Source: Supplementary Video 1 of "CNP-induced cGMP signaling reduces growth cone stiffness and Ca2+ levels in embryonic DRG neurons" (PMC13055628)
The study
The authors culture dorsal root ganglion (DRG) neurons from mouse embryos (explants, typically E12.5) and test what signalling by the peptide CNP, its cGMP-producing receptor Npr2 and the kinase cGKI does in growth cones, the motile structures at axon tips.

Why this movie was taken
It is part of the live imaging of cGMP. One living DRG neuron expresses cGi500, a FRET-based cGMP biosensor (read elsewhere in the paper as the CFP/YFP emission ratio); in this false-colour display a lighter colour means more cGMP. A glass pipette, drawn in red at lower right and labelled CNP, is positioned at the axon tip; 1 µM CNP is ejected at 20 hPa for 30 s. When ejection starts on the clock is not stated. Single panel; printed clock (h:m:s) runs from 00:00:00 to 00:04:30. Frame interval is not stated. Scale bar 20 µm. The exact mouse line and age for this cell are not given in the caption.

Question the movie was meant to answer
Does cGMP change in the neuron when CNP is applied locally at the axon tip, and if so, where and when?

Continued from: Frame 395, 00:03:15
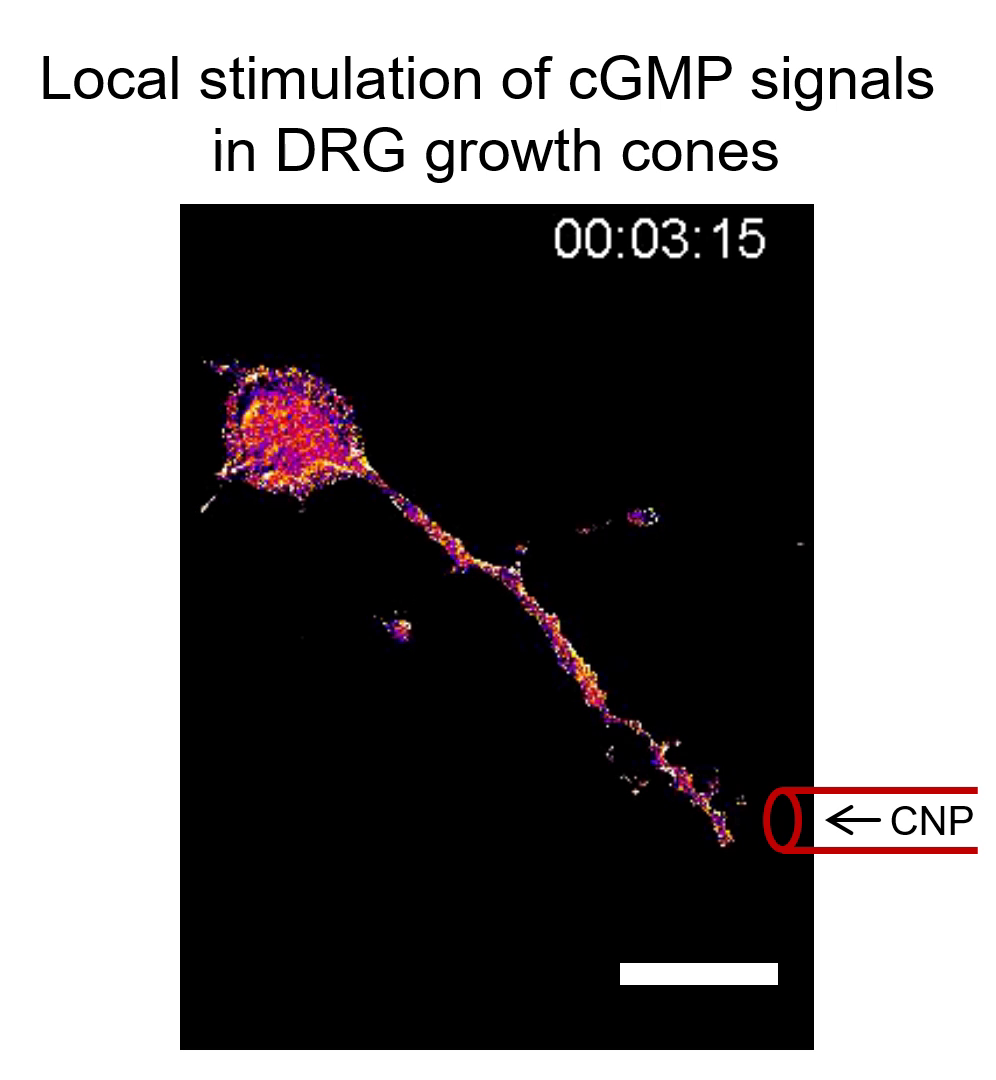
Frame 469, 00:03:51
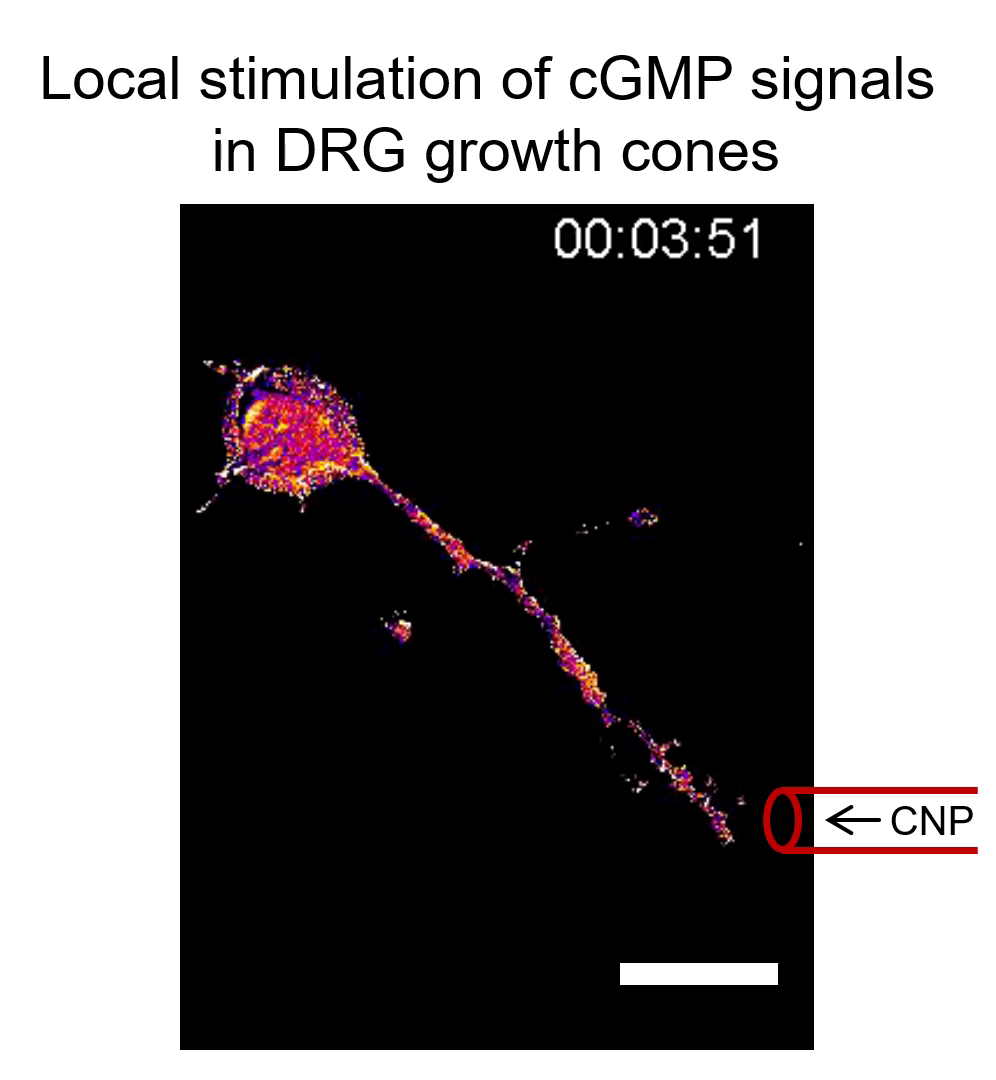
The neuron has settled close to a plateau, with cGMP still probably well above rest. The distal swelling holds about half of its peak rise, the middle of the shaft slips slowly, and the growth cone only flickers, with no second rise. The soma interior does not fall; it creeps upward again, at nearly the rate it showed before the response.

If the 30 s pulse began just before the response at about 00:02:30, ejection has probably ended. Lingering CNP, or Npr2 still occupied by it, could then drive enough synthesis to nearly balance the phosphodiesterases at a lower level than the peak.

Sensor drift is now easier to separate from cGMP. The detached fragment nearer the soma also keeps creeping up, and continuing its earlier drift roughly accounts for where it now reads. The same reasoning leaves the soma and axon clearly higher than drift alone predicts. The soma's renewed creep is therefore probably drift, riding on cGMP that stays raised and nearly steady. This assumes the drift kept its pace, so the axon's fast rise and partial fall remain the firmer evidence.

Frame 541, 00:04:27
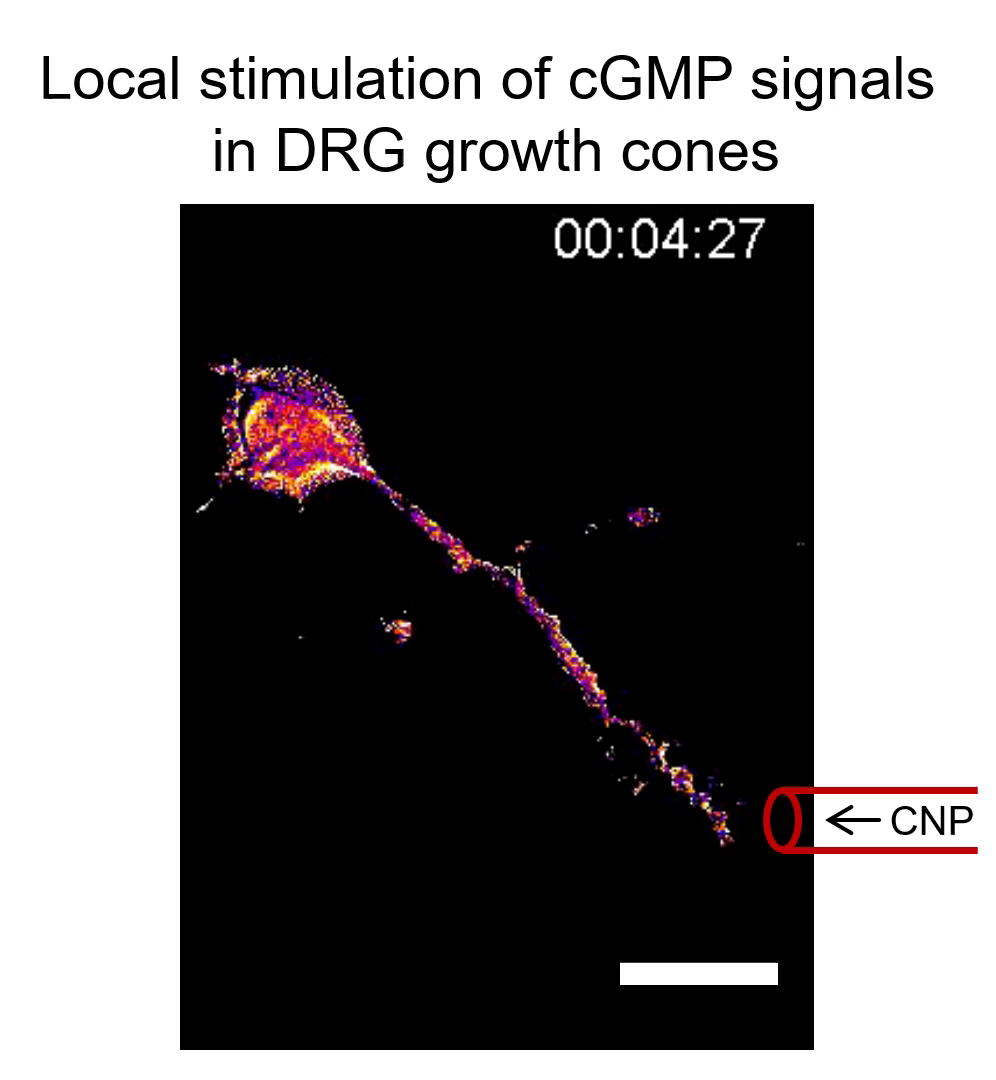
The neuron stays near its plateau, with no second cGMP response and no full return to its starting state. The axon shaft and distal swelling slip slowly but still keep roughly 40% of their peak rise, and the growth cone only flickers. The soma interior reads slightly higher, continuing its creep. The bright rims along its far side and near the axon base are sharper, but they stay narrow beside dark bands, so they still look like image mismatch and not cGMP pools.

If CNP release began near 00:02:30, it ended almost 90 s ago, and ejected peptide should largely have dispersed. Synthesis by Npr2 that still holds CNP could sustain some cGMP. Drift probably explains the soma's slow creep and most of the nearer detached fragment's raised reading, but not the step by which soma and axon still exceed their pre-response trend.

The secure result is therefore a rapid rise that began in the distal 17 µm of axon, growth cone included, and then fell back only partly, probably through phosphodiesterases. It fits working Npr2 at or near the growth cone, but doesn't exclude receptors on the shaft.

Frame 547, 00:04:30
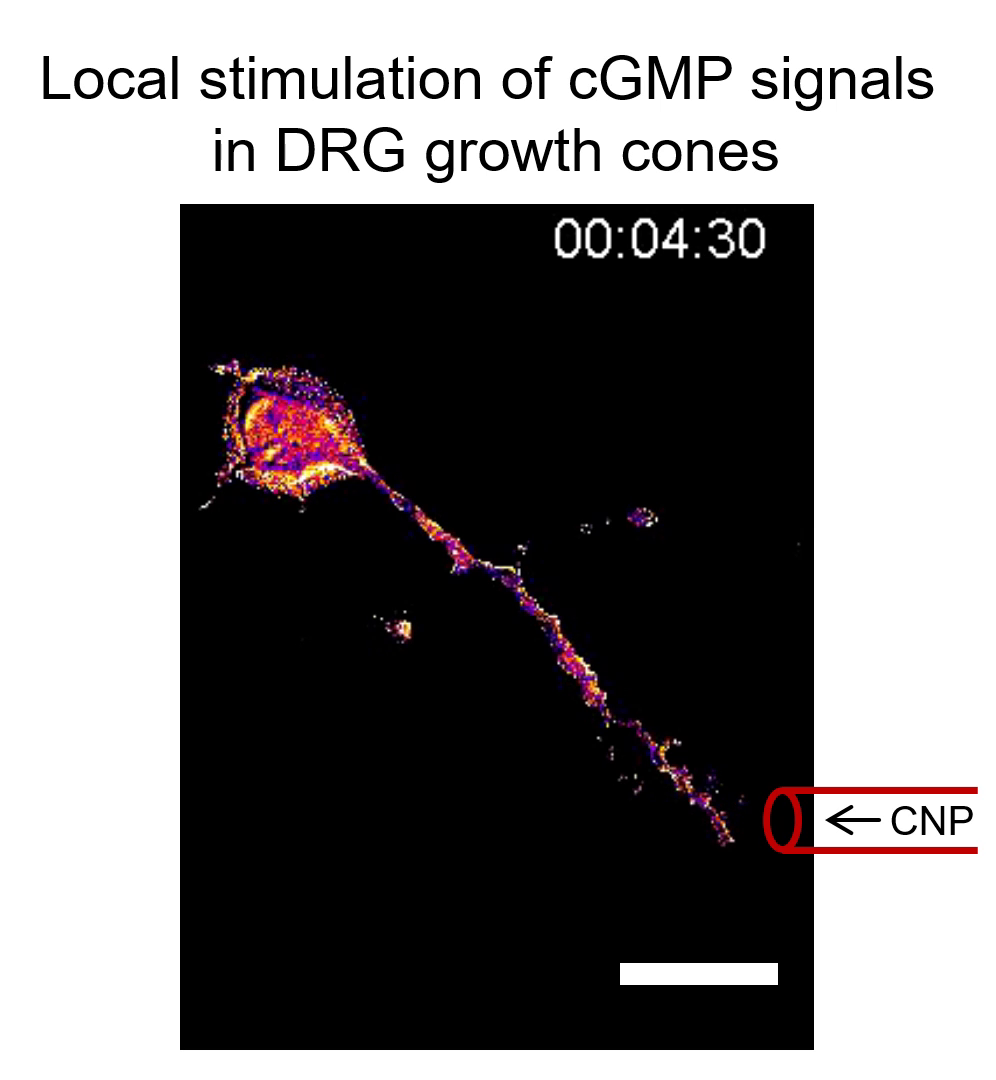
The neuron doesn't visibly change its cGMP in these last 3 s. The soma interior stays intermediate, while the axon shaft and growth cone remain partly raised and vary no more than their usual flicker. The soma's rim and the axon's outline look slightly crisper, which suggests focus or noise and not new cGMP.

The movie therefore ends with synthesis and breakdown nearly balanced, and without showing whether the neuron returns fully to rest. The nearer detached fragment still reads high, so sensor drift remains a good explanation for part of the soma's persistent signal, though probably not all of it.

A response confined to the growth cone is not what this cell shows: the rise began in the growth cone and the last stretch of axon, involved the whole axon within about 6 s and reached the soma soon after. Receptors at or near the tip probably started it, but CNP spreading to Npr2 along the shaft could have contributed too.

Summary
CNP binds Npr2 on the neuron's surface, Npr2 makes cGMP inside, and phosphodiesterases remove it, mainly PDE2A in embryonic DRG neurons [PMC5983660]; cGMP in turn activates cGKI. This is known from other work; the movie reports only cGMP, through cGi500. The neuron stayed near its low starting level until 00:02:27, apart from a slow, even somatic creep that a detached fragment shared and that was probably mostly sensor drift. At 00:02:30 the growth cone and last 17 µm or so of axon rose first. By 00:02:33 they were near their maximum, the swelling was not far behind, the proximal axon had risen less and the soma interior barely. By 00:02:39 nearly the whole shaft was high and the soma intermediate. Synthesis was therefore probably outrunning breakdown, first distally. The growth cone began to fall by about 00:02:48, the soma peaked around then, and the axon had lost roughly half its rise by 00:03:15. Both axon and soma stayed raised to the end at 00:04:30. Continuing the earlier drift would explain most of the fragment's late reading, but only part of the soma's.

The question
Largely answered for where and when on the clock. cGMP rises first in the growth cone and last stretch of axon at 00:02:30. The half-way point of the rise is reached at about 00:02:31 at the tip, 00:02:32 in the swelling, 00:02:34 in the proximal axon and 00:02:38 in the soma, a spread of about 15 µm/s along the axon. With frames 3 s apart, these times are interpolated. This tip-first order supports a response to CNP delivered there. It doesn't show whether the later spread is diffusing cGMP or CNP washing onto shaft receptors; both fit. The unmarked ejection time leaves the delay unknown, and without a vehicle ejection or an Npr2-deficient neuron, this single cell cannot prove dependence on CNP or Npr2.

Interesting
First, the fall began only about 15 to 18 s after the first rise. If the 30 s ejection started just before the response, cGMP was falling while CNP was still arriving, perhaps because cGMP stimulates PDE2A or Npr2 desensitizes; confidence is low without the ejection time. Marking the ejection and adding a PDE2 inhibitor would test this. A cGMP-insensitive sensor would show how much of the later plateau is drift.

Second, the shaft climbed past the growth cone by 00:02:36 to 00:02:39, although the growth cone rose first. Npr2 may work along the shaft, not only at the tip; confidence is moderate, since sensor saturation or the thin tip could hide a gradient. Co-ejecting a dye to map CNP, aiming flow away from the soma, or uncaging cGMP at the tip alone would test this.

Third, the axon tip kept nearly the same position from 00:00:00 to 00:04:30, despite the cGMP rise. A brief pulse may not alter advance, or any effect may be slower. I am fairly sure of the position but not of finer motility, which this ratio display shows poorly. Longer membrane or actin imaging with vehicle controls would test it.

